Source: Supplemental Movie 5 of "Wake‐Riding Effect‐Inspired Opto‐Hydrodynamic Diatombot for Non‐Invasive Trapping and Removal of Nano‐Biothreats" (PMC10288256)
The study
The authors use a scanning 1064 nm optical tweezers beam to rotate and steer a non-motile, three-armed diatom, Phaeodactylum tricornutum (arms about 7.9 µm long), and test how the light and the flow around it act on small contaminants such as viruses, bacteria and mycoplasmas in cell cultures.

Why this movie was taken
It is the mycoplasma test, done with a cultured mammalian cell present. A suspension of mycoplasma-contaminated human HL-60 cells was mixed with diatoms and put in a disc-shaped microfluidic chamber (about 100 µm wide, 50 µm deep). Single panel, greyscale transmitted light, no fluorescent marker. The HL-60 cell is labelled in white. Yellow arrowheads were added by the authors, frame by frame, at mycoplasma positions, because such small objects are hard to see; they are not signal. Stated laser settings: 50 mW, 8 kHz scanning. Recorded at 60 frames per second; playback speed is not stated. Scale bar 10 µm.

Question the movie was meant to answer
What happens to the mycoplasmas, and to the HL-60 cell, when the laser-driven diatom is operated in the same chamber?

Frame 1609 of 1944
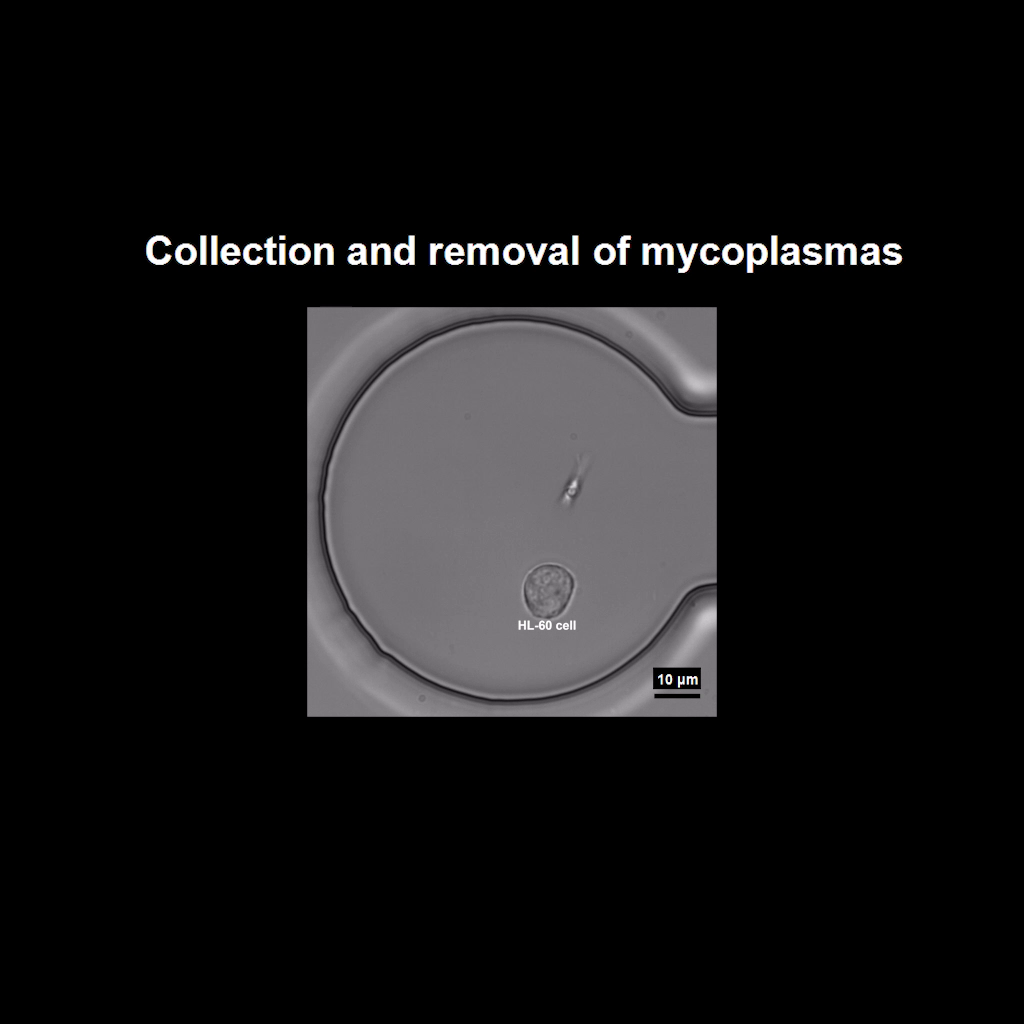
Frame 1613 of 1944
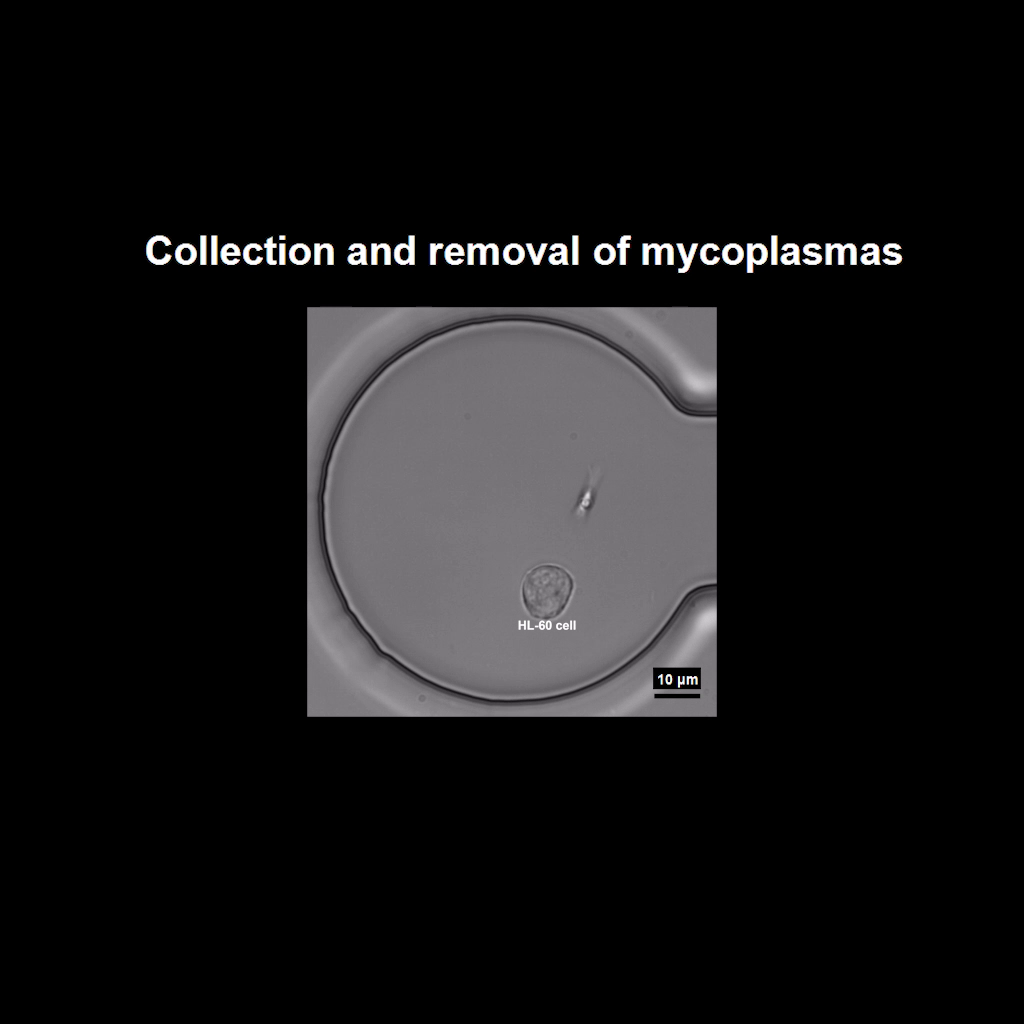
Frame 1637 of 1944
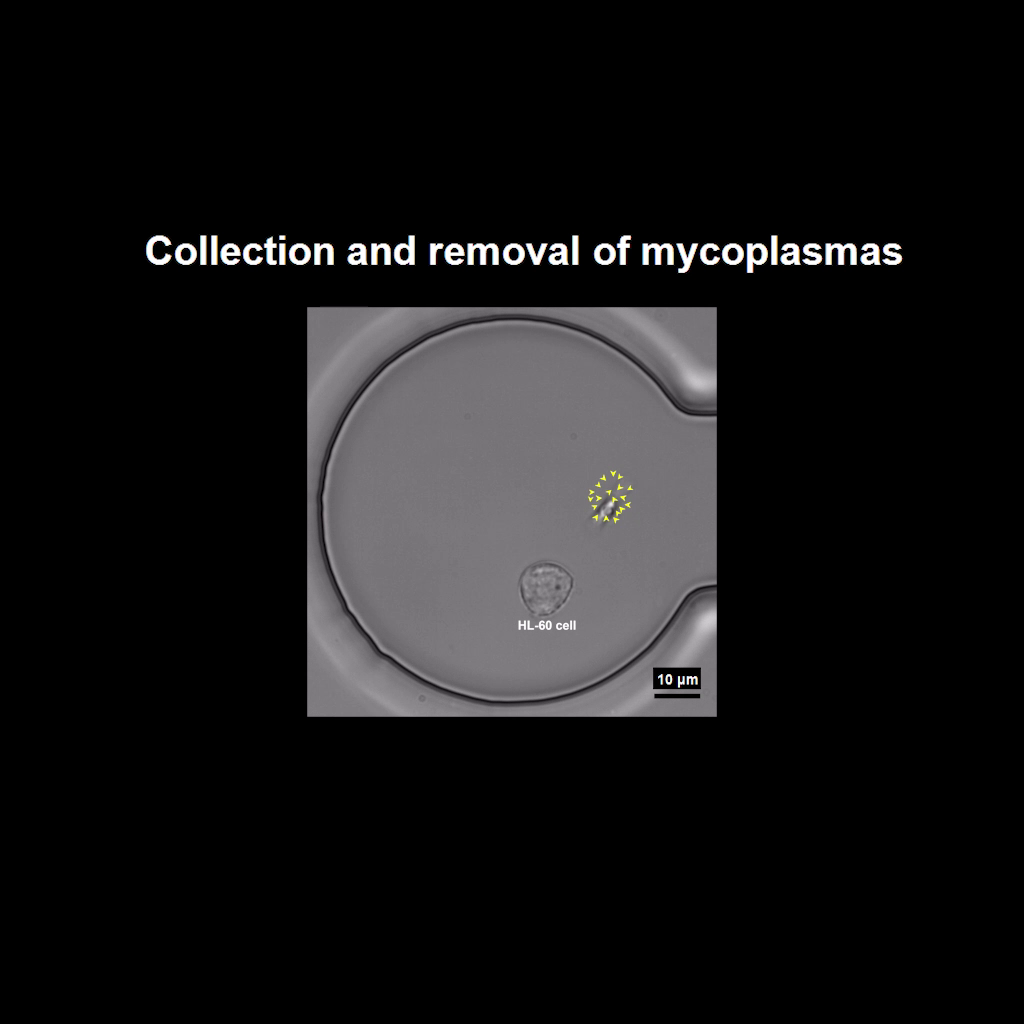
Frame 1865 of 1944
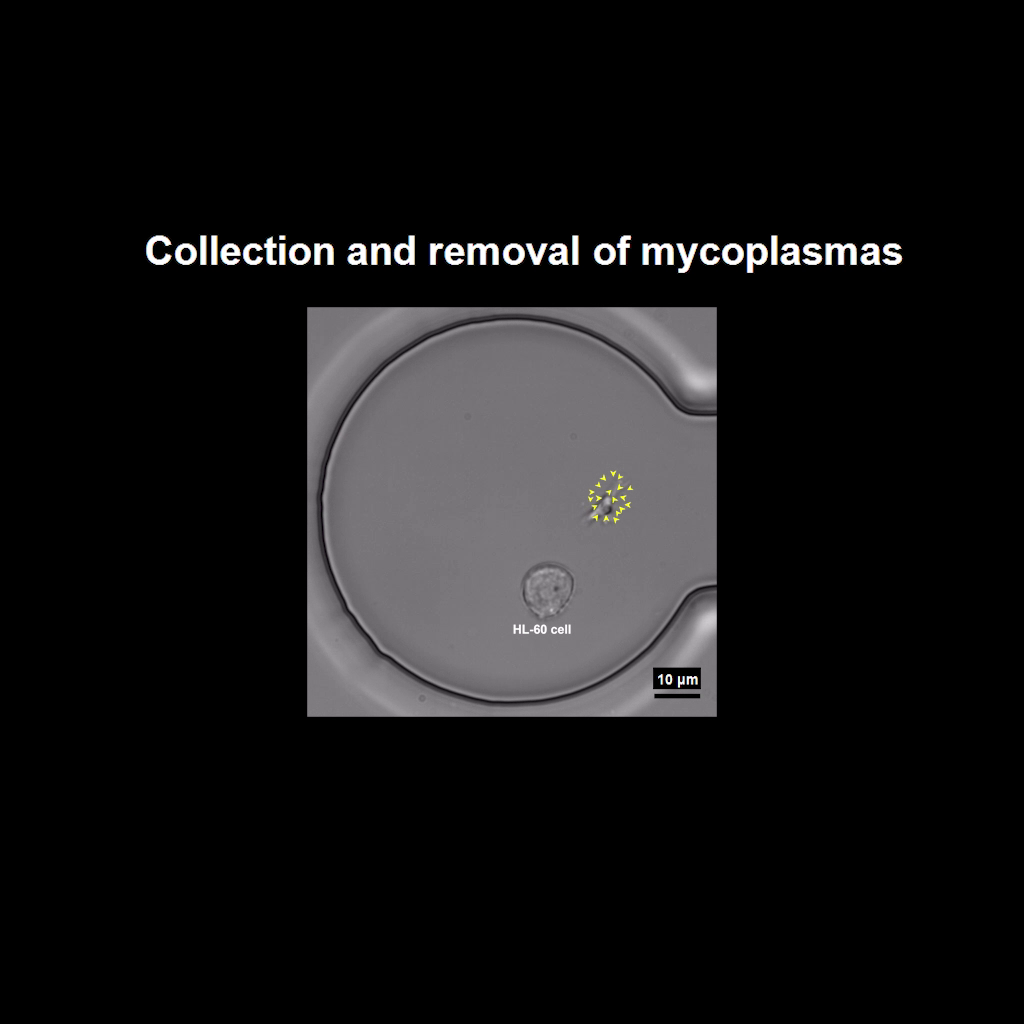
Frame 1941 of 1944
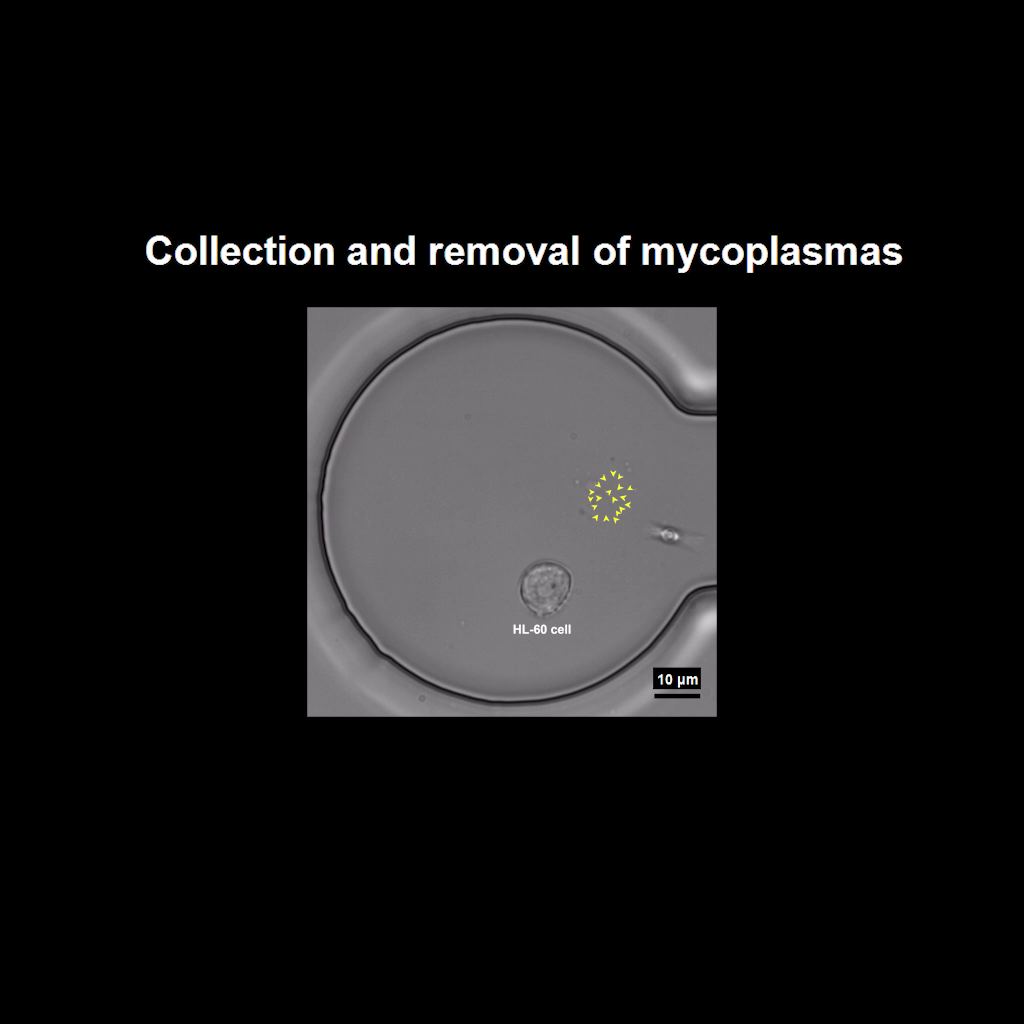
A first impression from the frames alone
The gathered mycoplasmas stay behind and begin to scatter once the diatom leaves, so the hold is conditional rather than adhesive. Seen: the diatom slides to the edge of the marked group by 1889 and is clear of it, toward the opening, by 1941. No comparable cluster travels with it. Faint specks are visible at 1941 just outside the ring of arrowheads as well as near it, although the arrowheads have not moved. Inference: the bacteria were confined by the trapping light, or by flow tied to the active drive, and were not glued to the diatom wall or firmly to each other. The specks outside the ring suggest the group loosens within a few tens of frames. This makes the diatom a gather-and-drop tool. It also conflicts with the on-screen word 'removal', because nothing crosses the opening in the movie. Caveat: the specks are at the limit of resolution and their identity as mycoplasmas is not shown.

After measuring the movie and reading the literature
Diatom drops its gathered microbes, which then scatter
When the laser-driven diatom leaves, at least five tiny specks out of the nineteen gathered microbes claimed are left loose in the chamber, outside the authors' fixed markers, and the paper itself describes this drop as a planned release made by switching off the laser.

The first reader saw the marked mycoplasmas stay behind and begin to scatter when the diatom leaves, and read this as a conditional, not adhesive, hold. Part of this can be counted. Five strong specks are visible at the end, against 19 mycoplasmas claimed; the rest cannot be followed, so the movie does not show that the whole group stayed.

The diatom pauses by the marked spot from frame 1625, shifts left by 1885-1889, then loops up, right and down and is still in view at 1941. With one detector, any free speck is found near the group in 1 of 81 sampled frames in 1301-1621, in 0 of 30 early in the pause, in 14 of 37 later in the pause, and in 8 of 8 from 1913 to 1941. At 1941 the five lie 6.9-8.4 um from the ring centre, beyond the outermost arrowhead at 5.4 um, where the same pixels were blank earlier. The arrowheads never move: they mark a drop site, not later positions.

Two things go against the first reading. Specks come loose during the pause, before departure. And two of the five first appear right behind the moving diatom; the brighter then slows after 7.2 um in all. Wake dragging, brief attachment or debris stirred into focus could each explain this; I think wake dragging likeliest, but it is untested.

Loose particles beside fixed arrowheads recur in S4 and S6, four of five panels tested; in the E. coli panel the count does not exceed its earlier maximum, and in the adenovirus movie nothing convincing is left.

The explanation is ordinary. The paper says the laser is turned off, the flow disappears, the load is released and the diatom moves on in a 5 mW trap. Fig. 3d shows this episode, with a dashed circle for released mycoplasmas; Figs S16 and S22 show released E. coli. Nothing in the movie reports the laser state, so light force and flow cannot be separated, and a possible cut at 1621-1625 makes the pause length unsafe. The steadier HL-60 cell in the pause fits a stopped drive but also slower playback. That the specks are mycoplasmas is not shown.

Laser-off release with a few particles stuck is also known from an optical nanofibre (PMC9146747). What remains is a small, single-event detail: leaky release and quick spread, not quantified in the passages I read. The reader's point about 'removal' is fair: in this movie the load is relocated within the imaged field. Low novelty.

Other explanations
1. Specks already present before gathering: about 2%. Against: noise level at all five places in 1301-1621.
2. Compression or display artefact: about 3%. Against: contrast far above noise, persistence over 8 of 8 final frames, empty control window.
3. Debris stirred up or brought into focus by the passing diatom instead of released cargo: about 10-15% for the three specks above the ring, which appear where it just passed; lower for the two at the left of the release site.
4. Part of the cargo held by attachment or the weak central trap and shed later: about 20% for the trailing pair. Wake dragging fits at least as well. Cargo still attached under the bright diatom image cannot be excluded, since up to 14 of 19 are unaccounted for.
5. Cut near 1621-1625: arrowheads appear, diatom shifts about 20 px, image shifts 0.15-0.2 px with a small brightness change. Plausible; it precedes the release and does not create the specks, but it makes the pause length unsafe as a time.

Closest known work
Nearest: PMC10288256, the source (opened): same laser-off release, stated, drawn and repeated for E. coli. Left over: post-release spread beyond the ring and the two trailing specks, seen once. PMC9146747 (opened): about 30 and 116 polystyrene nanoparticles gathered on an optical nanofibre and released by turning lasers off, images at 1-2 s, with several or two stuck on the fibre; same gather-and-release and incomplete release; differs in fixed fibre, plastic particles, no diatom. PMC11910605 (not opened, search opening only): light-driven microrobot carrying nanoparticles. No closer paper appeared in seven searches.

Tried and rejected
A moving-window tracker of the HL-60 cell locked on to a still feature (correlation 1.0); replaced by a fixed window. The first diatom tracker picked up the channel wall; redone in a bounded window. Ring radius in a check was contaminated by non-arrow pixels; redone. Diffusion coefficients not computed: possible cut, unknown playback rate and diatom wake. Counting all 19 after release was impossible. The S4 E. coli panel is nearly unchanging from about frame 801, so only 751-781 were used for it in a check. My first report said most specks stay; that was not counted and is withdrawn.

